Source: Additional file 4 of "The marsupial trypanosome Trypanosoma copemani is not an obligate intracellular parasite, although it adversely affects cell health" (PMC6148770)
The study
The authors incubate cultured mammalian cells with T. cruzi or with two genotypes of T. copemani (G1 and G2), and use light, live-cell confocal and electron microscopy to examine how parasites and host cells interact.

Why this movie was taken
It belongs to the live-cell dye-uptake experiments. PtK2 cells (potoroo kidney epithelial line), seeded on a glass-bottom dish, were incubated with T. copemani G2 trypomastigotes. Propidium iodide was added 8 h after infection; it does not cross intact membranes and fluoresces when bound to DNA, so red marks cells with compromised membranes. Parasites can also stain; their nuclei are smaller than those of PtK2 cells. Single panel: differential interference contrast (grey) merged with propidium iodide (red). The caption gives 8 to 24 h of incubation; the methods give intervals of 15-60 min, the exact one for this file not being stated. No clock or scale bar is visible in the frames supplied. Separate control dishes, including one without parasites, are not shown here.

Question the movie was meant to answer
Does propidium iodide staining of PtK2 cells change during incubation with G2 trypomastigotes, and what happens to the cells?

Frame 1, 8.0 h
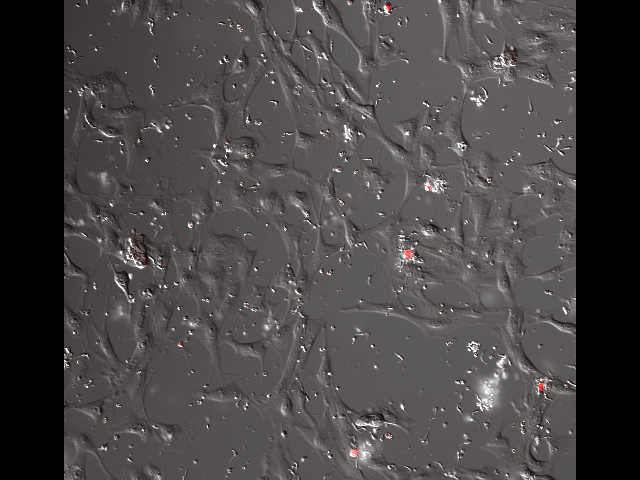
PtK2 cells, an epithelial line from the potoroo (a marsupial), share this dish with T. copemani G2 trypomastigotes, the flagellated extracellular form. A living PtK2 cell spreads by gripping the substrate through adhesions tensioned by actin, and its intact plasma membrane holds ion gradients and excludes propidium iodide. The experiment asks whether that barrier fails in the parasites' company. In T. cruzi, invasion is linked to small membrane wounds that the host repairs by lysosome exocytosis; whether G2 wounds cells this way cannot be read from this frame.

At 8 h most PtK2 cells still hold their barrier: they lie flat, joined by long processes into an open network, and their nuclei are unstained. The gaps may reflect sparse seeding or earlier retraction, since no earlier frame exists. Parasites lie over cells and bare substrate alike, singly and in clumps. Many small bodies carry pinpoint propidium iodide signal, probably nuclei of dead or leaky trypanosomes. A handful of larger stained bodies, several within parasite clumps, are probably nuclei of PtK2 cells already permeable, though clustered dead parasites could contribute. Parasites may have gathered on dying cells or helped kill them; this frame cannot separate the two. This low staining is the baseline.

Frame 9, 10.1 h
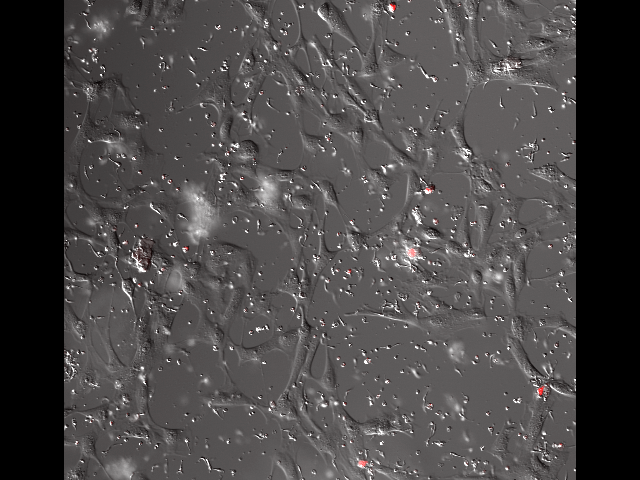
The PtK2 monolayer keeps its membrane barrier through these two hours: nearly all nuclei still exclude propidium iodide, and the large stained bodies are essentially the handful present at 8 h. Dye entry is therefore not spreading from those sites to neighbouring cells. Cells stay attached and spread, with only modest changes in processes and gap edges, which is ordinary motility as plausibly as early retraction.

The parasite population changes more. Small bodies on cells and open substrate increase gradually, many compact and rounded, and more carry pinpoint stain. Settling from suspension, extracellular division or rounding of dying trypanosomes could each contribute; the stained ones have probably lost membrane integrity.

Parasite clumps come and go, some floating above the focal plane. One clump dispersed from a stained body that stayed behind, so clumping there was transient and proximity alone does not show that parasites caused the damage. Another stained body looks fainter under overlying, defocused parasites, which is not evidence of resealing.

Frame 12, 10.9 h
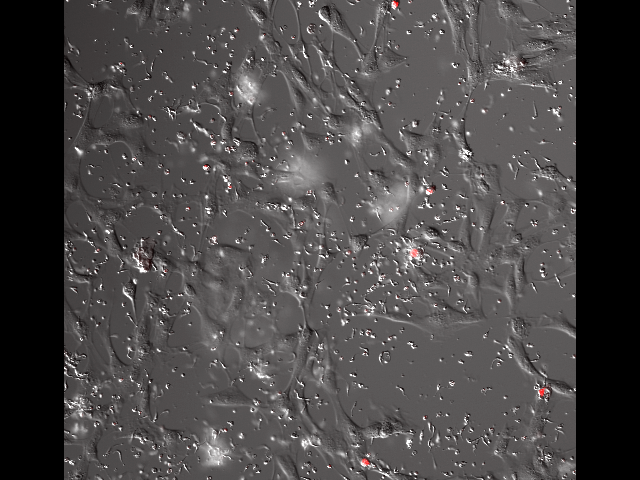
The PtK2 cells still hold their barrier. The same few large propidium iodide-stained bodies persist, no neighbouring nucleus clearly joins them, and the cells stay spread. These bodies keep their places relative to the network, as expected of nuclei in anchored dead cells, while many small stained bodies change position or vanish. Those are probably dead or leaky trypanosomes, loosely attached and jostled by medium flow or swimming neighbours.

The parasites supply most of the change. More lie in the focal plane by 10.9 h, many of them elongated, with groups newly gathered along a cell edge and over bare substrate. Such local rises within one frame step are too abrupt for division alone, so arrival by swimming or settling is the likelier cause here, though slower division could add to it. Defocused clumps shift or vanish between frames, probably mobile aggregates above the monolayer that may shed parasites onto it. Parasites stay massed around one stained nucleus, so clumping can also last, but rising contact has not yet produced detectable new host permeability.

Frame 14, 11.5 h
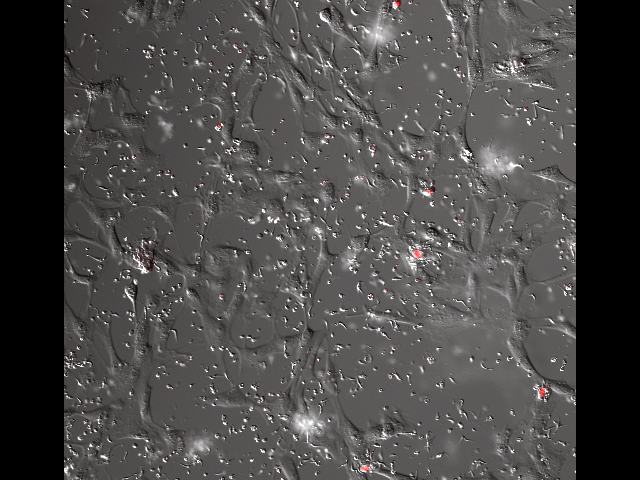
The PtK2 barrier still holds: the same few large propidium iodide-stained bodies remain, and no neighbouring nucleus clearly joins them. Even the cells next to the central stained nucleus, which has kept its coat of parasites, stay unstained, so nothing released there is permeabilising neighbours on this timescale. The cells remain attached, although several edges along the gaps have shifted or curved. Balanced protrusion and retraction could do this, and a net loss of spread area is not evident.

Parasite contact is mostly short-lived. The dense group between that nucleus and the nearby cell edge thinned within one frame step, and only some of the space has since refilled. Such fast turnover fits swimming or drifting parasites with weak adhesion, and means the local build-up at 10.9 h was not steady accumulation. Those still around the dead cell may be held by sticky debris, exposed DNA or each other; active attraction is possible but untested here. Pinpoint-stained parasites remain scattered, without a clear rise.

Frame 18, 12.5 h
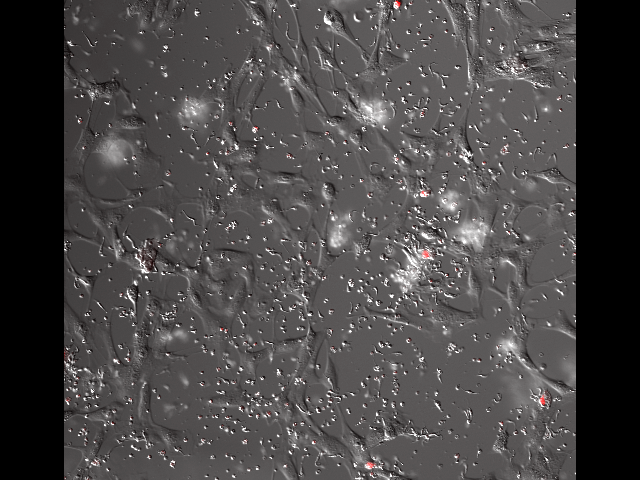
The PtK2 cells still hold their barrier at 12.5 h: nuclei within the network remain unstained. The one possible addition is faint, persistent propidium iodide signal in a parasite cluster at the edge of the field, which could be dead parasites or a partly visible host nucleus.

A large parasite aggregate appears beside the central dead cell by 12.0 h and is still there at 12.5 h, slightly looser, so contact here outlasts the earlier brief gatherings. Drifting aggregates can evidently lodge on the layer, probably caught by sticky debris or already attached parasites. The stained nucleus then creeps sideways, so this dead cell is less firmly anchored than I suggested at 10.9 h; parasite tugging or pull from living neighbours could move it. Elsewhere, parasites repopulate the neighbouring open substrate within about half an hour, again favouring arrival over division.

Several PtK2 cells reshape their processes and gap edges, some into smooth arcs, probably actomyosin tension between adhesions rather than clear collapse.

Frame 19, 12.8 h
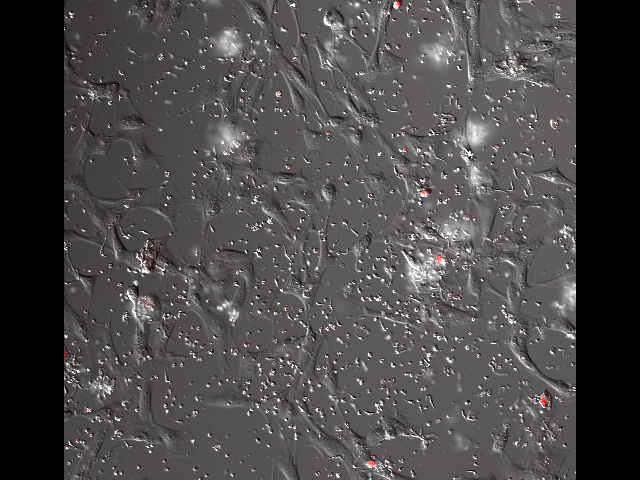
The PtK2 cells still keep propidium iodide out almost everywhere at 12.8 h. Two large parasite aggregates that hung over the network have moved off, and beneath one lies a spread, textured cell with no stained nucleus. Brief shadowing by an aggregate therefore did not permeabilise that cell, although such aggregates may barely touch the layer. Faint stain now lies within a parasite cluster along a process on the left; it is diffuse and could be dead parasites as easily as a host nucleus. The signal at the edge of the field is no longer faint: a thin, bright stained sliver shows there, as if part of an already dead nucleus were coming into view.

The central dead cell's nucleus shifts again, and the lodged aggregate moves with it. The two are probably physically linked, so a remnant working loose and dragged by the beating flagella of attached trypanosomes is plausible, though traction from living neighbours could also pull both. Other parasites beside it have thinned, so only part of the group is firmly held. Neighbouring cells remain attached, some by slender processes, without clear wider retraction.

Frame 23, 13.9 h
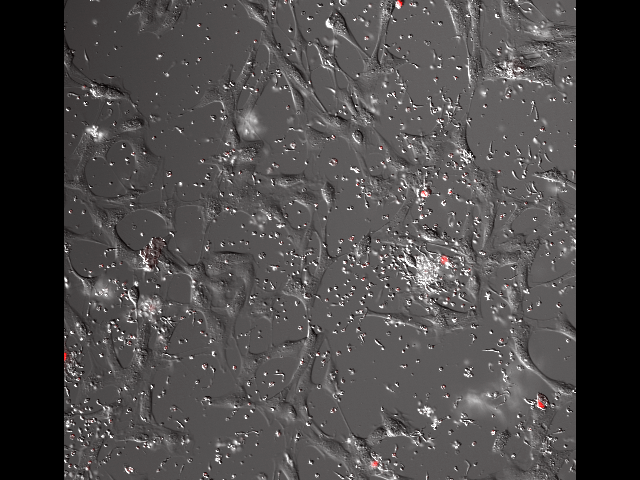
The PtK2 barrier still holds while the parasites redistribute. A bright stained body now shows at the left edge of the field among parasites. It widens from the edge inward at full brightness, as an already dead nucleus sliding into view would, so it is not evidence of a newly failing membrane. Within view, even cells under heavy parasite contact have gained no clearly stained nucleus. Parasites largely vacate the open substrate beside the lower network while remaining dense around the central dead cell and in the lower left. Much of this clearing follows a large aggregate passing overhead at about 13.3 to 13.6 h, so local flow or recruitment into it could have lifted loosely attached parasites, though swimming away is also possible.

The central dead nucleus and its aggregate again shift together, but other stained nuclei also move slightly in different directions. Uneven traction from living neighbours thus becomes a better explanation than flagellar pulling alone.

Beside that aggregate, an unstained spindle shortens into an oval; it is probably a PtK2 cell losing its adhesions. A compact, tapered cell near the upper edge narrows further, and a central cell body becomes more angular, without detaching or collapsing.

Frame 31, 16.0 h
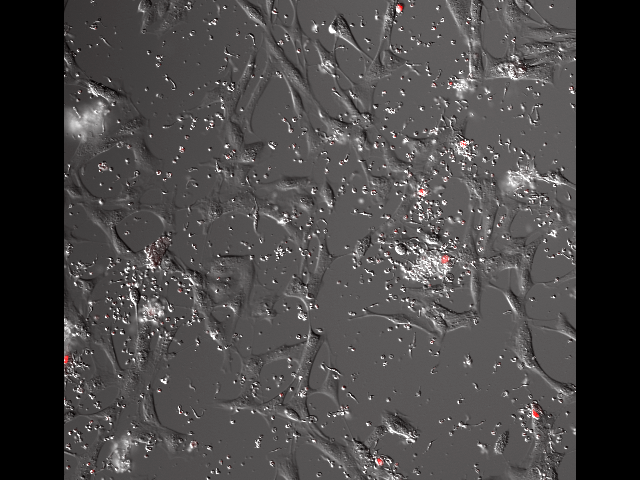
A new candidate for membrane failure appears where a PtK2 cell tears loose. A refractile knot, probably parasites, has sat on that cell's edge above the central dead cells since 8 h. The edge kept its smooth arc until 13.9 h, then lost its lower anchorage and recoiled with the knot at 14.1 h, leaving a gap to its neighbour. Propidium iodide signal appears in the knot by 14.4 h and persists at 16.0 h. Hours of contact alone therefore did not open the membrane; detachment came first. The stained body has only about half the area of most established stained nuclei, so it could be a condensed host nucleus or several dead trypanosomes. Most other nuclei in view still exclude the dye.

Retraction is now clearer. Near the central dead cell, sheet-like cells narrow into angular bodies with thin processes, the oval cell beside the aggregate rounds into a smooth, unstained sphere, and a curved bridge at the lower right is lost. Actomyosin tension is probably outpacing adhesion while membranes remain sealed, so shape loss need not follow permeabilisation.

The central aggregate broadens beside its dead nucleus, and another crowd forms around the lower-left cluster, probably by recruitment.

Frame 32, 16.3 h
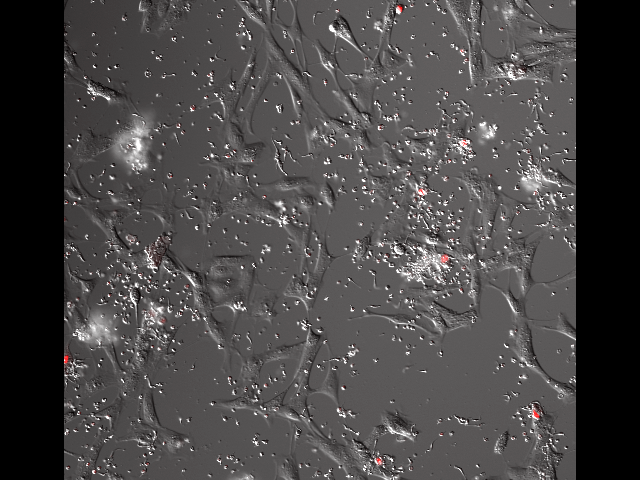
The PtK2 barrier changes little in these 20 minutes: the same large propidium iodide-stained bodies remain and no new host nucleus clearly joins them. The site above the central dead cells keeps its signal in place while loose parasites around it rearrange, modestly favouring an anchored host nucleus over drifting dead trypanosomes.

The aggregate at the far left slides off a spread, granular cell with no stained nucleus, so overhead passage again leaves no detectable damage. Another defocused aggregate arrives near the lower-left parasite crowd, where the lodged cluster now shows more distinct stained patches. Those are probably dying parasites, although rearrangement could have exposed stain already present or a host nucleus beneath.

Within that crowd, a teardrop-shaped body on a thin stalk, probably a retracted PtK2 cell, stays unstained, as expected if contraction can precede membrane failure. The neighbouring wedge-shaped mass retains weak, diffuse stain without a discrete nucleus, so its identity is still uncertain.

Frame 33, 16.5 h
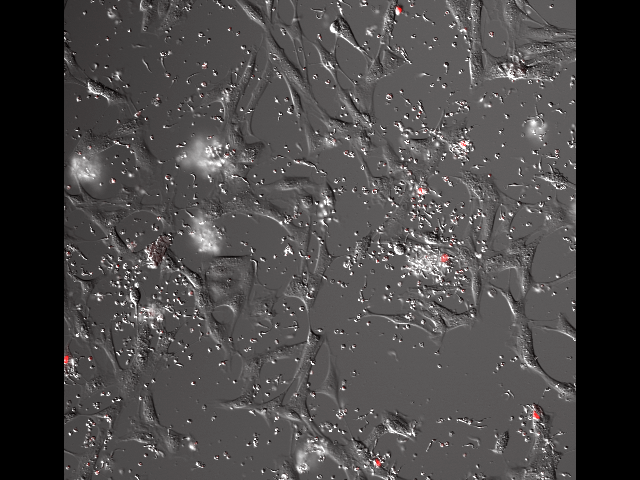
The PtK2 barrier holds through this short interval: the same large propidium iodide-stained nuclei persist and no new one clearly appears. The cell above the central dead cells keeps its stained body in place, still ringed by parasites, while the teardrop-shaped cell remains unstained, so its contraction has not yet been followed by detectable leakage.

Stain in the lodged lower-left cluster is now less distinct, weakening my reading at 16.3 h of progressive parasite death there; stained parasites probably rotated, left or became covered. The neighbouring wedge-shaped mass keeps its diffuse stain and place, so it is anchored material, still of uncertain identity.

Defocused aggregates redistribute across the left half, and the one beside the lower-left crowd is gone. At the right, another has cleared, exposing a compact granular body without a stained nucleus. Such turnover suggests that most aggregates drift or swim above the layer rather than attach. The four-sided cell beneath the newly arrived aggregate remains spread, its unstained nucleus visible.

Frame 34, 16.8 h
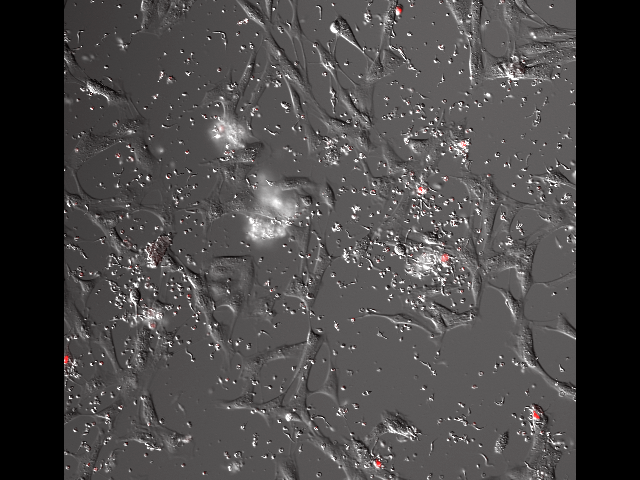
The PtK2 barrier again holds: the same large propidium iodide-stained nuclei stay in place and no clear new one joins them. Cells uncovered as aggregates leave the far left and the lower edge are still spread, with no stained nucleus, and the four-sided cell and the teardrop-shaped cell also exclude the dye. Brief overhead crowding therefore still shows no detectable cost to the host membrane.

Parasite aggregates reorganise within one frame step. A large, two-part mass now lies over the central network while others nearby have gone, so aggregates may have merged, though separate drift is equally possible. Another, near the upper network, contains faintly stained material, suggesting that it carries dead trypanosomes along with unstained ones.

At the lower-left cluster, a rounded stained body now stands out at its margin. It is probably a dying parasite or a small clump; one appearance does not establish a leaking host cell.

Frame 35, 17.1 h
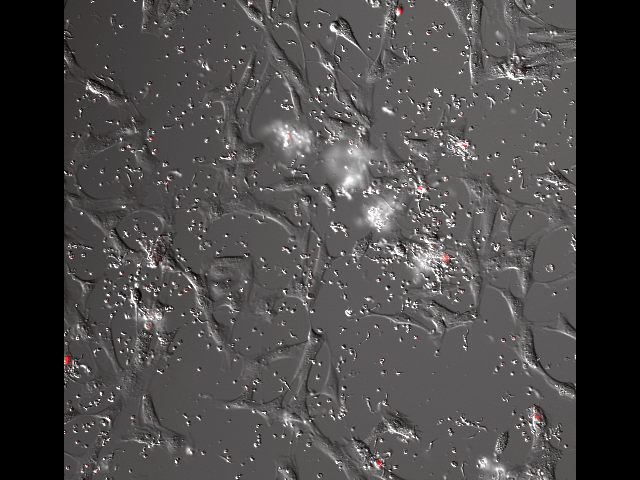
The PtK2 barrier still holds: the same large propidium iodide-stained nuclei stay in place and no clear new one joins them, although the lower-right dead nucleus has dimmed by about a third. Cells uncovered in the central network, including one with a smooth arched edge along a gap, remain spread with unstained nuclei. That arch probably reflects actomyosin tension held between adhesions, so these cells appear both sealed and mechanically anchored after the aggregate's passage.

The parasite aggregates move substantially in one frame step. The stained aggregate appears farther along the network with its stain still inside it, supporting my view that it carries dead trypanosomes rather than overlying a leaking host nucleus. The two-part mass has apparently also moved the same way and now lies as two separate bodies, weakening the idea of a merger. Shared direction suggests medium flow, although collective swimming could contribute.

Parasites rearrange around the lower-left wedge and the central dead cell, whose stained nucleus stays put, so their attachments there are partly loose.

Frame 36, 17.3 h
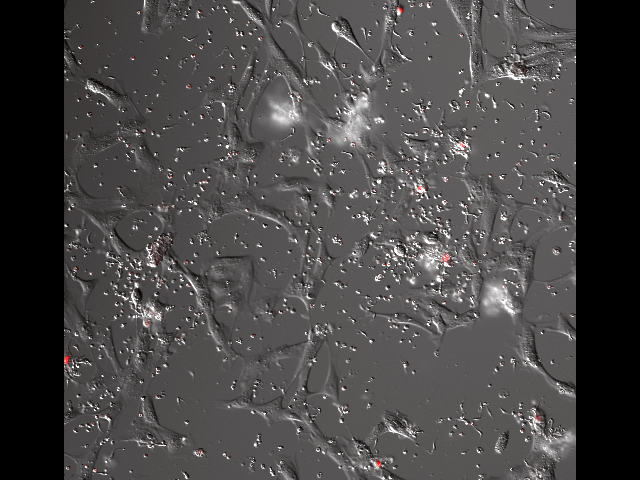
The PtK2 barrier still holds: no convincing new host nucleus joins the stained ones. The lower-right dead nucleus, however, loses about two thirds of its signal within this step. Its end of the cell swells into a blurred, refractile dome while the nearby aggregate lies over the adjoining cell rather than over it. The remnant is probably loosening and rising out of focus, or its chromatin is breaking down; parasites crowding around it could hide only part of it, and a dead cell would not repair its membrane.

The parasite aggregates turn over again. Two masses now lie farther up the central network, probably those seen at 17.1 h, while the most sharply focused one has gone and another covers cells to the right. These changes no longer share one obvious direction, so simple medium flow explains them less well. The upper mass shows no clear stain; if it is the stained aggregate, its dead trypanosomes have turned out of focus or been shed.

More parasites gather beside the central dead cell, possibly released by the vanished aggregate. Among them, the body that rounded from a spindle earlier stays unstained, so it is probably a contracted PtK2 cell with an intact membrane. The neighbouring contracted, granular cell also excludes the dye.

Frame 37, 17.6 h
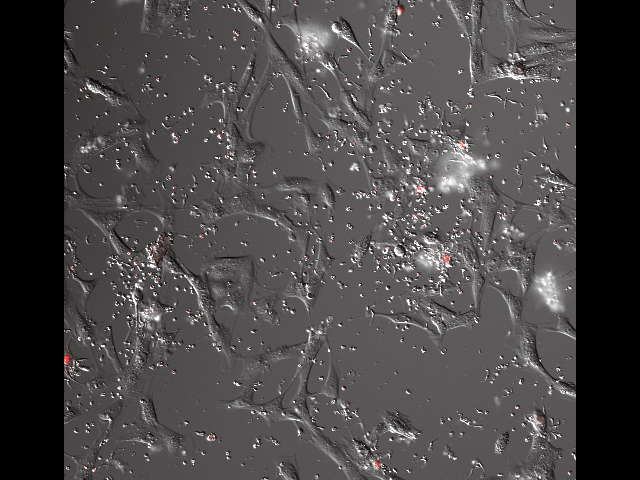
The PtK2 barrier still holds: most anchored stained nuclei persist and no clear new one joins them. As one aggregate shifts off cells to the right, it exposes branched processes still attached around a gap, with no stained nucleus. Another mass now covers the cell edge between two stained sites, hiding whatever happens beneath.

The lower-right nucleus fades almost to background, down to roughly a twentieth of its 16.8 h signal, although the aggregate near it has gone. Its dead cell remains a blurred, domed remnant, so rising out of focus explains part of the loss; DNA breakdown or release could explain the rest.

The lower-left wedge, less covered by parasites, shows diffuse propidium iodide signal across most of its body. Because this dye also binds RNA, a shrunken, permeable PtK2 cell now seems likelier, though compacted dead parasites remain possible.

Beside the central dead cell, the smooth rounded body keeps its place and stays unstained while parasites rearrange, favouring an anchored body over a drifting one.

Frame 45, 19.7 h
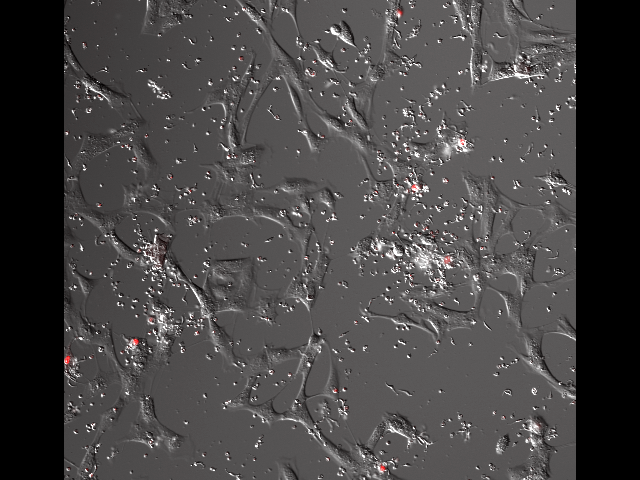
A contracted PtK2 cell in the lower left probably loses its hold and then its membrane barrier, although most nuclei still exclude propidium iodide. The teardrop-shaped cell, narrowed on its process since 8 h, still stands on its stalk at 17.9 h. By 18.1 h it has left its place and refractile lobes lie partway down the stalk. By 18.4 h a compact, refractile mass sits on the cell at the stalk's base, as if the stalk had recoiled. The mass is unstained through 18.9 h, then contains a large, bright stained body at 19.2 h that persists. Detachment before dye entry fits a cell dying after losing adhesion, with parasites possibly contributing; the nucleus could instead belong to the cell beneath. In the lodged cluster beside it, a smaller rounded stained body persists from 18.1 h, of uncertain identity.

Beside the central dead cell, parasites broaden into a dense mat by 18.7 h and stay massed around the smooth rounded body, which remains unstained. Heavy contact therefore has not been enough to permeabilise it, if it is a host cell. Overhead aggregates largely clear by 18.4 h and return only briefly, exposing no additional stained nucleus. The surviving network keeps its attachments and arched edges, so damage remains local.

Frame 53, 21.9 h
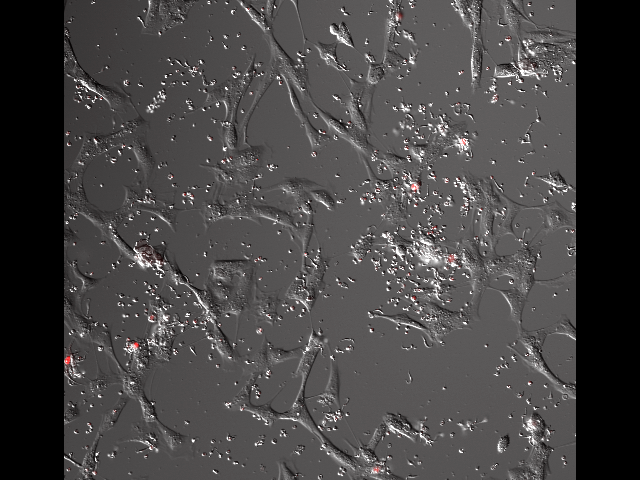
The PtK2 cells lose spread area while most still exclude propidium iodide: no convincing new host nucleus stains over these two hours. The lower-left candidate keeps its bright stained body in place throughout, favouring an anchored dead nucleus over a drifting parasite clump.

The already permeable wedge loses its angular outline, becoming a rounded mass by about 21.6 h with its diffuse stain retained. A remnant losing its last adhesions could round up this way, although rearranging parasites may contribute. Elsewhere, several unstained cells narrow more slowly: the four-sided cell draws in its margins, and lower-left cells become slender, with fine threads probably left as retraction fibres. Actomyosin tension exceeding weakening adhesion would explain this, whether from parasites, exhausted medium or imaging stress.

Parasites lie densely over the substrate below the central dead cell, without a clear field-wide rise in pinpoint-stained trypanosomes. The dead nuclei at the upper and lower edges lose about half their signal and the central one somewhat less, while those at the left edge and lower left stay bright. A field-wide focus change or bleaching alone cannot explain that; chromatin breakdown in the older dead cells, or local shifts and cover, is likelier.

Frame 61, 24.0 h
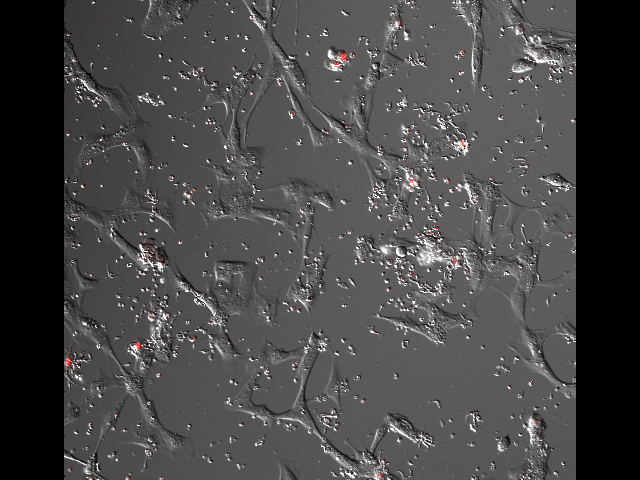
The clearest new PtK2 membrane failure comes in the upper network, just after a cell loses its tether. The tapered, granular cell with a smooth lobe stays stretched and unstained through 22.1 h. By 22.4 h it has sprung onto the small triangular cell beside it and broken into refractile lobes, still unstained, and by 22.7 h a large propidium iodide-stained body appears. The triangular cell then rounds beneath it, and a second stained patch shows there from 23.5 h. Two neighbouring cells probably failed in turn, though a fragmented nucleus is possible. Loss of attachment before dye entry, with lobes resembling blebs, fits a dying cell better than direct puncture. Few parasites touch it, so a crowd at the moment of failure was not required, though earlier contact or secreted factors remain possible.

At the upper right, a flattened cell margin rounds into a smooth, unstained bulge by 22.9 h, probably from adhesion loss. Faint stain at the lower right at 24.0 h is the remnant of the old dead nucleus, not a new one.

Across 8 to 24 h, staining is therefore gained by a few cells while retraction is broader. Most PtK2 cells still exclude the dye, and this dish alone cannot assign the parasites' contribution.

